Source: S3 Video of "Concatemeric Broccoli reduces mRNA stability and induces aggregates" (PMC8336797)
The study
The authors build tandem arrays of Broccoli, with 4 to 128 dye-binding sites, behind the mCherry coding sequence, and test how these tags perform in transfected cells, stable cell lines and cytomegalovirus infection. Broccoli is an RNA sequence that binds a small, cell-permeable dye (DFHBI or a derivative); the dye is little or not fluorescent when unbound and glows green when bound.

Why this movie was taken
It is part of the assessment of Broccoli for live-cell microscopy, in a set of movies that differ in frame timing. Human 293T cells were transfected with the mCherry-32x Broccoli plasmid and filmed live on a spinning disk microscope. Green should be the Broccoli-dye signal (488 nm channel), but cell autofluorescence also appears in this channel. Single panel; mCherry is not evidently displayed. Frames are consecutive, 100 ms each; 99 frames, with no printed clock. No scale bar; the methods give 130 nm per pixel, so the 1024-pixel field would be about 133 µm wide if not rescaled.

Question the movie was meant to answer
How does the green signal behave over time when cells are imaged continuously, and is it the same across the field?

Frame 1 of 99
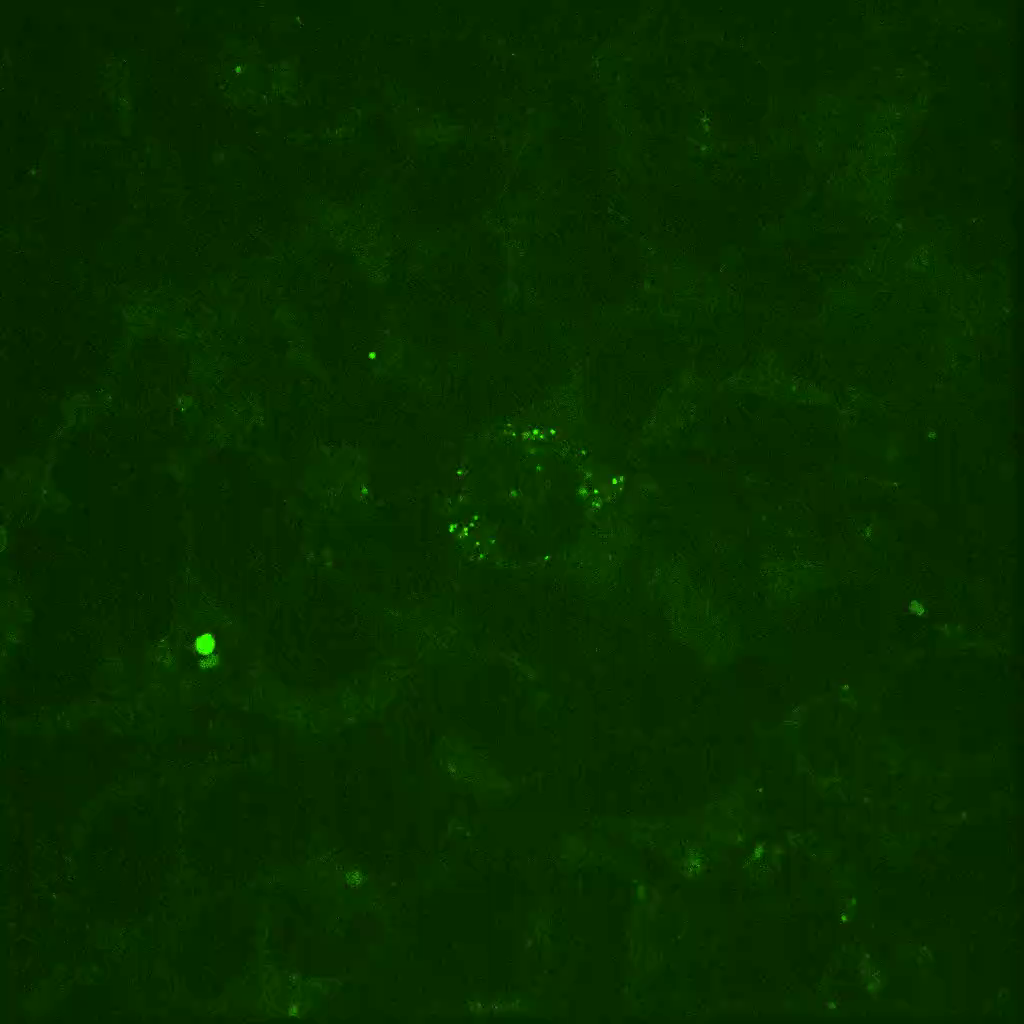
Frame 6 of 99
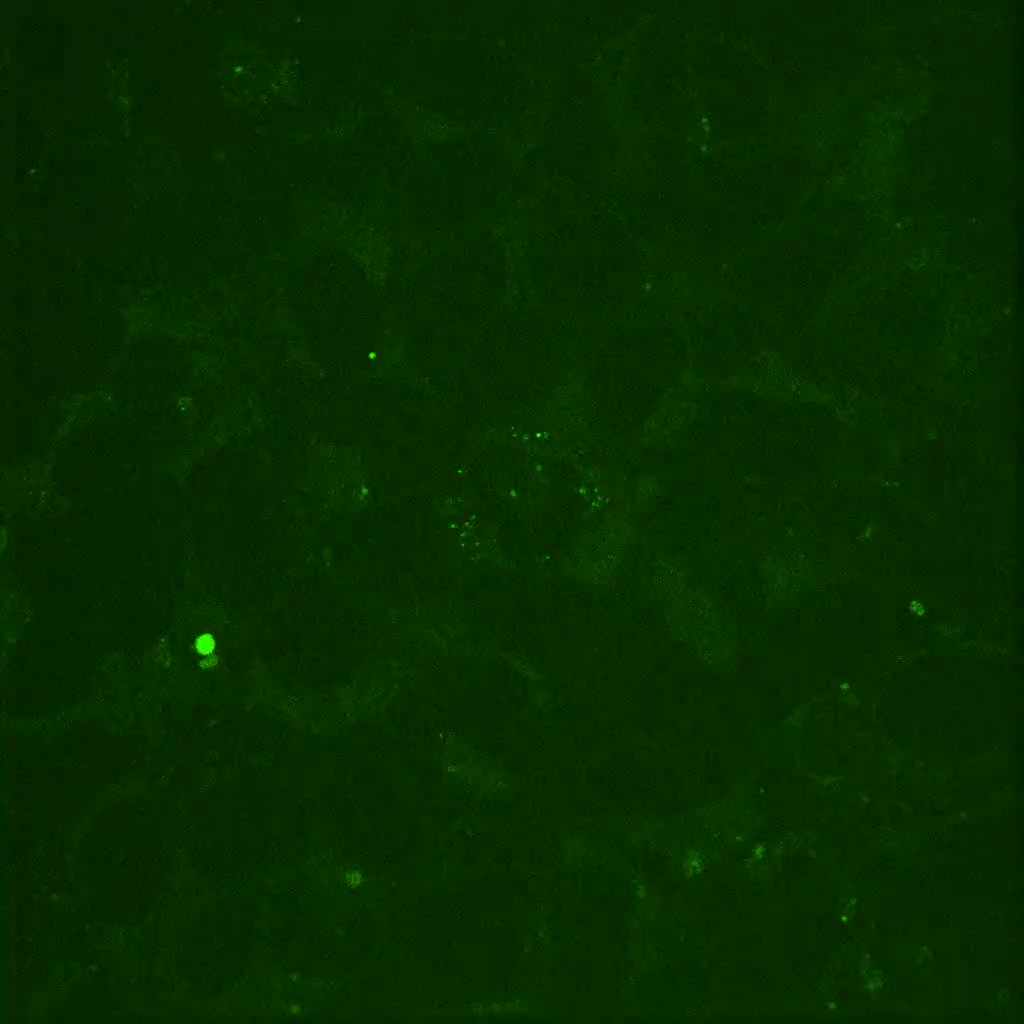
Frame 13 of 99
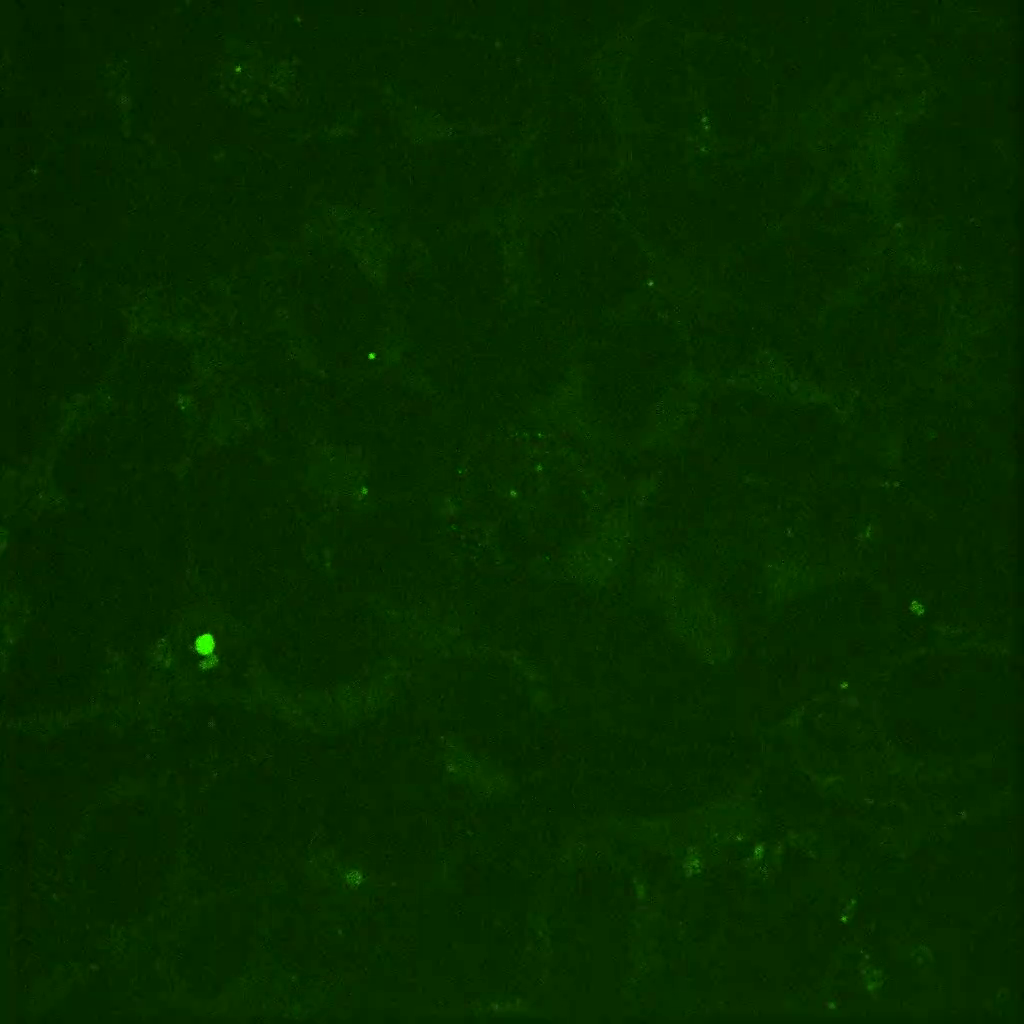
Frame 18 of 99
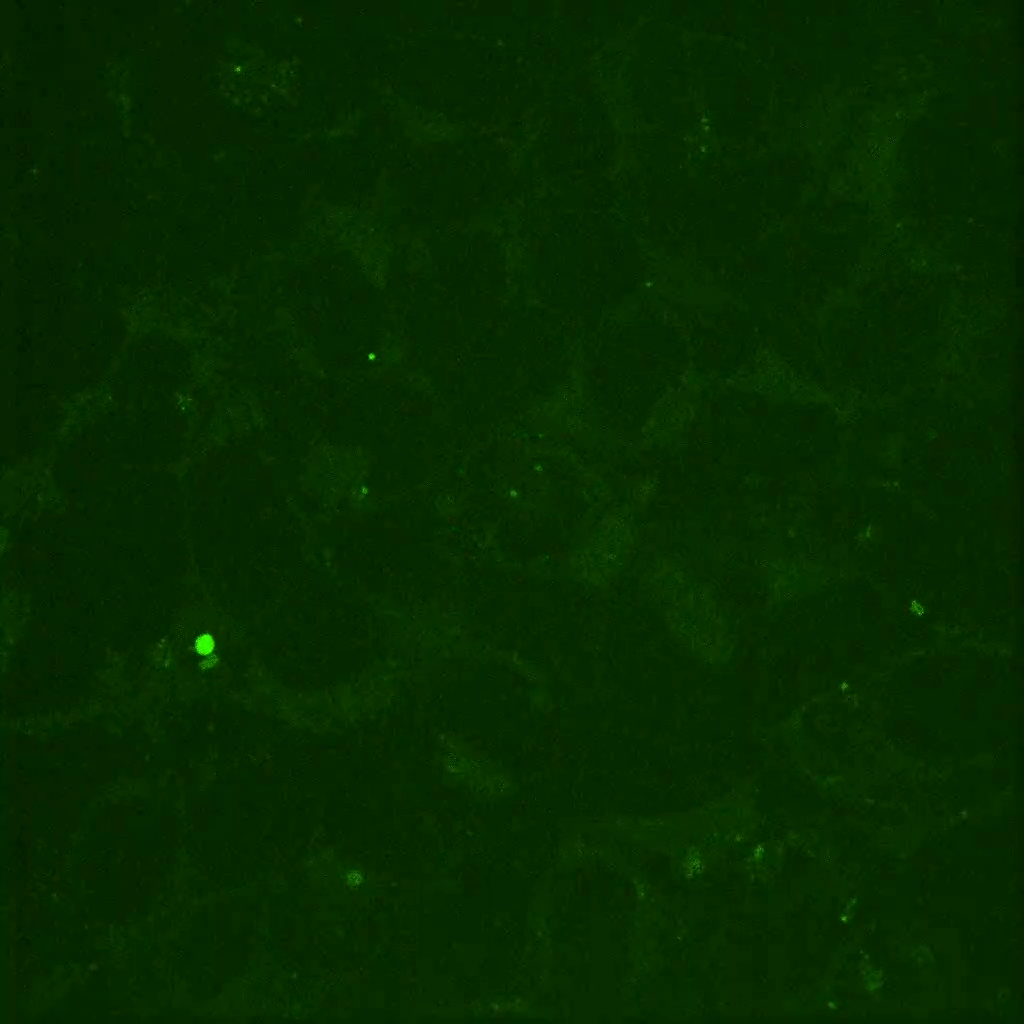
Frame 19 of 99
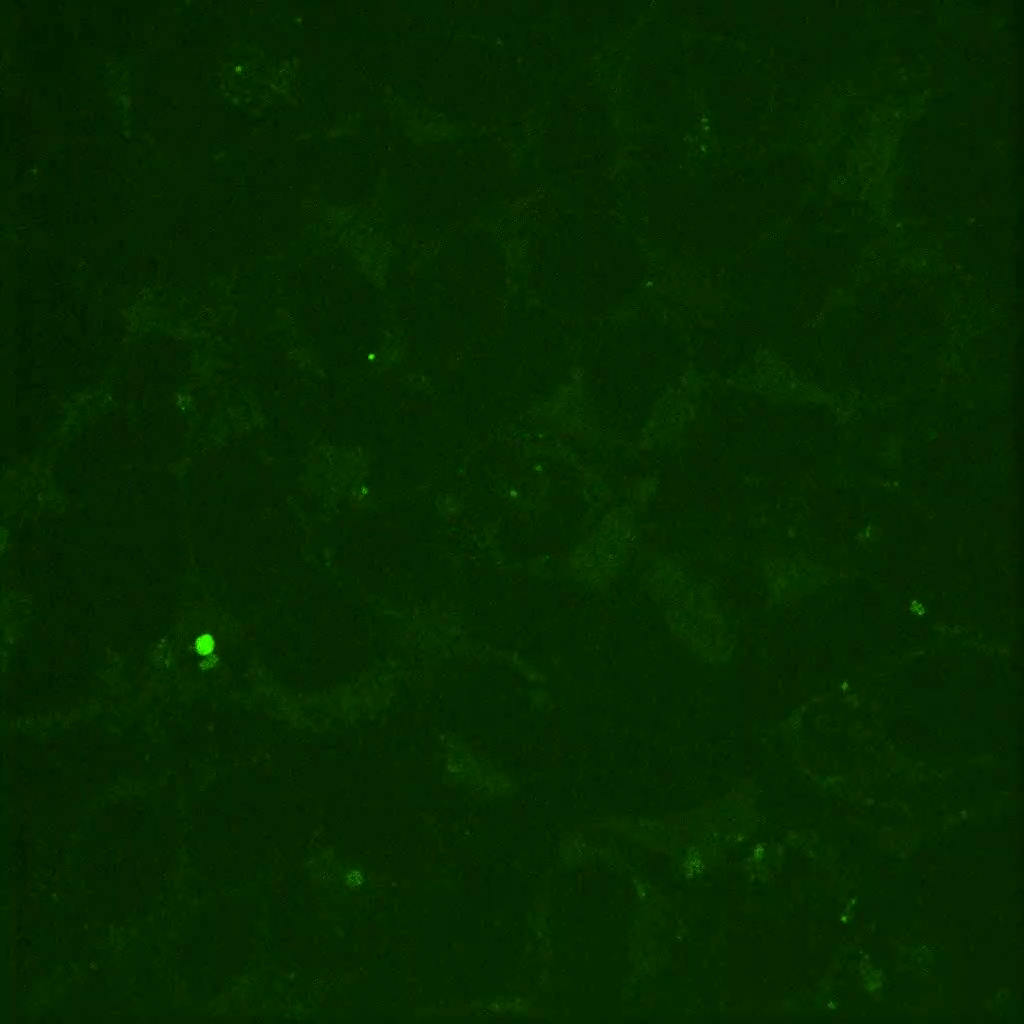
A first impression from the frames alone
Near-immobile puncta go dark in place with a sub-second time constant. About thirty sharp puncta fade together with a time constant near 0.4 s and reach background by about 1.7 s. Survivors stay within a few tenths of a micrometre of where they started. Light-driven loss of dye from Broccoli is known from related work and explains the fading. It does not explain the stillness, since freely diffusing mRNPs should shift visibly in this time. The particles may be tethered mRNA (ER, cytoskeleton or granule), multi-transcript assemblies, or dye-loaded vesicles. The movie does not separate these.

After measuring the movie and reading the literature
Fast-fading Broccoli dots are not fixed in place
In one cell, green RNA-tag dots fade in about half a second, as the authors report, but they are not anchored: many shift measurably within half a second, and in a slower movie of the same field most have changed places after seven seconds.

Missing first: this set has no dye-only movie and no RNA or organelle label, so what the puncta are is untested. What can be tested is whether they fade quickly and whether they stay put.

Fading. In the one cell examined, 34 puncta fall to 5 by frame 18, with a pooled time constant of 0.37 s. Persistent spots in the same field lose far less, so focus or lamp change is not the cause. S1 shows fast loss in diffuse signal, 0.6-0.8 s. The authors report the bleaching and use it to recognise Broccoli. Light-driven, reversible dye escape is published for related Spinach.

Motion within half a second. From frame 1, 11 of 13 fading puncta moved farther than the median persistent spot, and 9 of 13 beyond its 95th percentile; medians 0.25 and 0.105 um. Two of 13 moved less than a pixel. The result holds for isolated puncta (7 of 9, p=0.009) and from frame 3 (p=0.01), but not from frame 2 (p=0.08). So this part is moderate evidence. Simulated motionless puncta, fading and h264-encoded, gave 0.08 px2, far below the real 3.1-5.7 px2; diffusion of roughly 0.02-0.06 um2/s would match.

Motion over seconds. This is the decisive evidence. S4 shows the same field and apparently the same cell every 7 s. The file repeats each exposure about seven times. Across 41 steps between the 42 distinct exposures, the puncta pattern changed more than the rest of the field 41 times; median correlations were 0.19 and 0.51. Only 12.5% of 1,068 puncta had a partner within 1.5 px at the next exposure. A dim persistent spot inside the same cell stayed within 2 px in 34 of 41 steps, so the cell did not carry them. In S1, 27 of 37 fading spots moved more than the median persistent spot, although 17 moved under a pixel.

Meaning. There is no unexplained stillness. Tracked Mango-tagged mRNA foci show 0.12-0.46 um2/s, comparable to about 0.1-0.2 here. No general tether is needed; a tethered minority is possible. The paper shows puncta with 16 or more repeats, finds no increase in P-body or stress-granule area, and proposes RNA aggregation. Aggregates are therefore the likeliest identity, by inference; dye-loaded vesicles remain open.

Figures 1-3 and 7 and supplementary figures 1-3 show no motion or bleaching curve. The fading is in the paper; near-immobility is not supported; a rough mobility from one cell is all that is new.

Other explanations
1. All or most puncta tethered: about 5%; a tethered minority about 50%. For: 2 of 13 (S3) and 17 of 37 (S1) moved under one pixel in 0.5 s. Against: 41 of 41 S4 steps; MSD growth; D=0 simulation. Slow directed or confined motion is not excluded by 0.5 s tracks.
2. Dye-loaded vesicles or lysosomes: about 20%. For: perinuclear clusters, vesicle-like motion, no dye-only movie. Against: fast loss with recovery is the authors' Broccoli signature; no obvious such puncta in mCherry-only or 4x cells in Fig 2B.
3. Single mRNAs: about 20%. For: slope overlaps the published range. Against: few bright puncta; authors report aggregates and no single-molecule sensitivity.
4. P-bodies or stress granules: about 5%. Against: DDX6 and eIF3a spot area unchanged. Not tested for 32x, nor as colocalisation.
5. S3 motion produced by compression, low signal or unequal fading: about 20%. For: frame-2 start not significant. Against: simulation 0.08 px2; isolated puncta and frame-3 start still differ. S4 does not depend on this.

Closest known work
Nearest: PMC8336797 (source, opened): same puncta, fading, recovery, aggregation; no tracking found. Left as new: only a rough mobility estimate. PMC7062757 (Mango II arrays, opened, passages): tracked mRNA foci with MSD 0.122 um2/s overall, 0.464 cytosolic; different aptamer and dye, but it sets expected mobility. PMC8016939 (Baby Spinach, opened, passages): light isomerises bound DFHBI, which can escape reversibly; in vitro, related aptamer, explains the fading. PMC7090087 (Broccoli-tagged Sindbis virus, opened, first part): diffuse and perinuclear vesicle-like RNA; viral RNA, no mobility in the part read. PMC10824717 (solid-like RNA foci, not opened, abstract only): related idea of RNA self-assembly.

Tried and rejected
Stage drift or common motion (0.2 px or less; no coherent displacement among 14 puncta). Localisation error alone (D=0 simulation). Fixed 9x9 window centroids jumped between clustered neighbours; replaced by per-frame detection and linking. A first simulation returned nothing; rerun smaller. S4 file-frame correlation was biased by duplicates; redone on 42 exposures. Whole-cell movement as the cause of S4 scrambling: rejected by the persistent in-cell spot, 34 of 41 steps within 2 px. Test that went against me: S3 tracks started at frame 2, p=0.08, and stricter subsets p=0.24-0.26.

